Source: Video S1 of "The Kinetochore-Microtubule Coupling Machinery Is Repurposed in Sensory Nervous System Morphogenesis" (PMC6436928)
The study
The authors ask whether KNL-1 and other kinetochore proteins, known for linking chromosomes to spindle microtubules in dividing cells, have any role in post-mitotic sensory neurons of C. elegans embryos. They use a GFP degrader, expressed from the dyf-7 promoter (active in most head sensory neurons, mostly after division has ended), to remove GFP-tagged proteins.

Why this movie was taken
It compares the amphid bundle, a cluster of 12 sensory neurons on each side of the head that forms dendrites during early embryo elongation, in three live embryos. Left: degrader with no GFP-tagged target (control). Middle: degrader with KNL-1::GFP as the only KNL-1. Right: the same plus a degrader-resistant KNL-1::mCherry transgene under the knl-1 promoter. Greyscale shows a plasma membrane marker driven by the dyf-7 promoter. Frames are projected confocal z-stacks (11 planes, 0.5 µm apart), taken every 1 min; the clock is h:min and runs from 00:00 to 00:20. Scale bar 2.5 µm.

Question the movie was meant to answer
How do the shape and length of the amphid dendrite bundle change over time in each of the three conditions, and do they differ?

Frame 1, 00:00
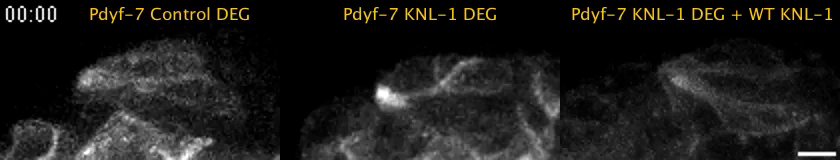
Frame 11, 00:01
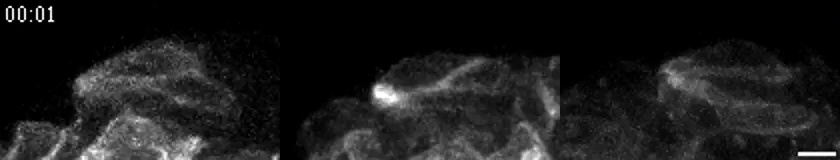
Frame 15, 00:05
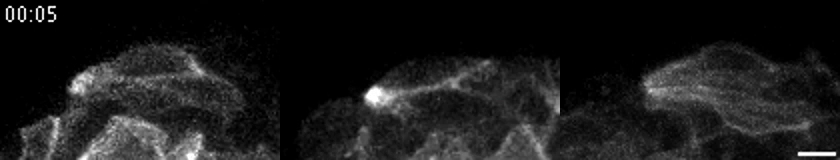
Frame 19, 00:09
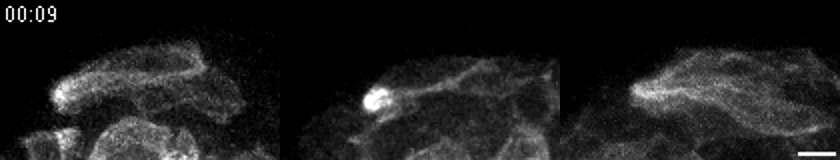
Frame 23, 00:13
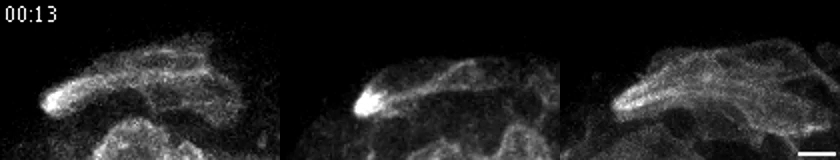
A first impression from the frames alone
The compact bright tip may be a normal intermediate that the degraded neurons do not leave. Seen: the control starts as a broad taper, gathers marker into a bright compact tip (about 00:05 to 00:13), then shows bright membrane along a lengthening shaft (00:14 to 00:20). The degraded embryo has the compact tip at 00:00 and still has it at 00:20, with dim membrane behind. Inference: normal building may have two steps, gathering of endings and then distribution of membrane and dendrites along a shaft. KNL-1 loss may block the second step rather than simply slow elongation. A slow embryo should look like an earlier control. This one instead resembles a middle stage without the surrounding taper. One embryo per condition, so staging and tilt remain open.

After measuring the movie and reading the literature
Bright dendrite tip persists, but arrest is unproven
In the one worm embryo shown without KNL-1, the joined dendrite ends stay a bright knob for all 21 minutes imaged while creeping forward, but the one control matches that knob at no more than one minute and the one rescued embryo never does, so the knob is not shown to be a normal stage at which growth is blocked.

The movie cannot decide whether KNL-1 loss blocks a normal step: there is one embryo per condition, with no staging, no 3D view and no later frames. The measurements that could be run lean against the proposal.

Twelve amphid neurons on each side of the embryonic head first join at one point and then draw out dendrites together. The first reader saw the control gather marker at a bright tip and then form a shaft, while the KNL-1-degraded embryo kept the tip.

The persistent knob is real in that embryo: the tip outshines membrane 3-4.5 µm behind it in 21 of 21 minutes, by 2.0-3.2 times, over nine traced paths. Capping all panels equally keeps the contrast, although its tip is clipped in every frame. The control is tip-heavy only moderately, above 1.3 in 7 of 21 minutes in the wide band, before returning to 1.0. It reaches the mutant range in 1 of 21 minutes in that band and 0 of 21 in a narrow one; the rescue does so in 0 of 21. The control's tip and shaft both brighten, so redistribution of membrane is not shown.

The degraded tip still advances at about half control speed. The rescue is most tip-heavy at its start. In printed stills, a lasting isolated knob appears by eye in 1 of 5 degraded or mutant examples, whereas an NDC-80 rescue passes from bright tip to shaft. The authors report L1 dendrites not substantially shortened after KMN loss, which argues against a permanent block but not a delay.

My own simpler reading also lost ground. If slowness were enough, embryos with equally short bundles should look alike. They do not: 1 of 1 control and 8 of 8 rescue minutes of matching traced length fall below every degraded minute, though length was traced to a hand-chosen end point. The account I keep, at 45%, is inferred: a normal rosette vertex, slow extension, and disordered neurons reaching it from outside the slab, as the extra deep/ventral process suggests. Abnormal gathering, tilt and stage stay close rivals.

Fan and colleagues already described the rosette, its vertex becoming the tips, and embryos where the rosette forms without extension. What remains new is one embryo's sustained tip-heavy profile, visible but not measured in the source Figure 3B, which plots rate alone. Unsaturated ratios in many staged embryos with a vertex marker would decide it.

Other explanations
1. Abnormal structure, not a normal stage (over-gathered or disordered endings), about 22%. For: 0-1 of 21 control and 0 of 21 rescue minutes reach the mutant range; length-matched minutes do not either. Against: 1 embryo; the NDC-80-DEG example lacks it.
2. Mainly optics, display or stage, about 20%. For: clipping in every frame; 11 planes at 0.5 µm; bundle depth and orientation vary by the authors' account; control and rescue marker brightens with time, degraded does not. Against: capping all panels equally keeps the contrast, so clipping alone fails; tilt and stage remain untested.
3. Arrest or long hold before shaft building (first reader), about 10%. For: profile tip-heavy 21 of 21 minutes; closest control profile is 00:14 (distance 0.055 wide, 0.084 narrow). Against: that is one isolated minute (00:13 and 00:15 are 0.111 and 0.139 wide); the tip still moves; rescue shows no such stage; L1 dendrites after KMN loss are not substantially short, which argues against permanent arrest.
4. Leftover KNL-1::GFP adding to the green tip, about 3%. Against: Figure 2A shows signal loss with the degrader and text places KMN along dendrites, unlike tip-concentrated GIP-2. Some Figure 1A insets do look brighter where KNL-1::GFP-labelled dendrites converge, so it is not zero.

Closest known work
PMC6400498 (Fan et al. 2019, eLife; opened) is nearest. Same: amphid neurons first form a rosette with DYF-7 and PAR-6 at the vertex; the vertex becomes the tips, is carried by the epidermis, and dendrites follow in a tight bundle. In 26 of 79 elt-1(RNAi) embryos extension is abolished though the rosette forms, so gathering and extension are already separable. What is left as new: only a tip-heavy membrane profile held for 21 minutes in one KNL-1-DEG embryo, of unknown cause.
PMC6436928 (source; opened): same embryos, rate only.
PMC7900421 (passages): amphid tips towed by epidermis; bottle-shaped cells look like rosettes from the apical side. No KNL-1 loss in passages read.
PMC11238089 (passages): KNL-1 loss in amphid axons and ganglia.
PMC11613958 (passages): KNL-1 in PVD branching and actin.
PMC12675366: no match for the words searched.

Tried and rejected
Simple slow extension as a full account: rejected by the approximate length match. Clipping as the whole cause: equal capping kept the contrast. Path choice: nine paths per minute gave nearly the same ratios. Using 00:14 as a matching stage: one isolated minute. Rescue tip displacement (0.34 µm/min) includes embryo movement and tracker jumps, so it is not used as extension. Peak half-width and width behind the tip were too noisy. Raw intensities were not compared between panels because display scaling is unknown. A first scale-bar script failed and was corrected.

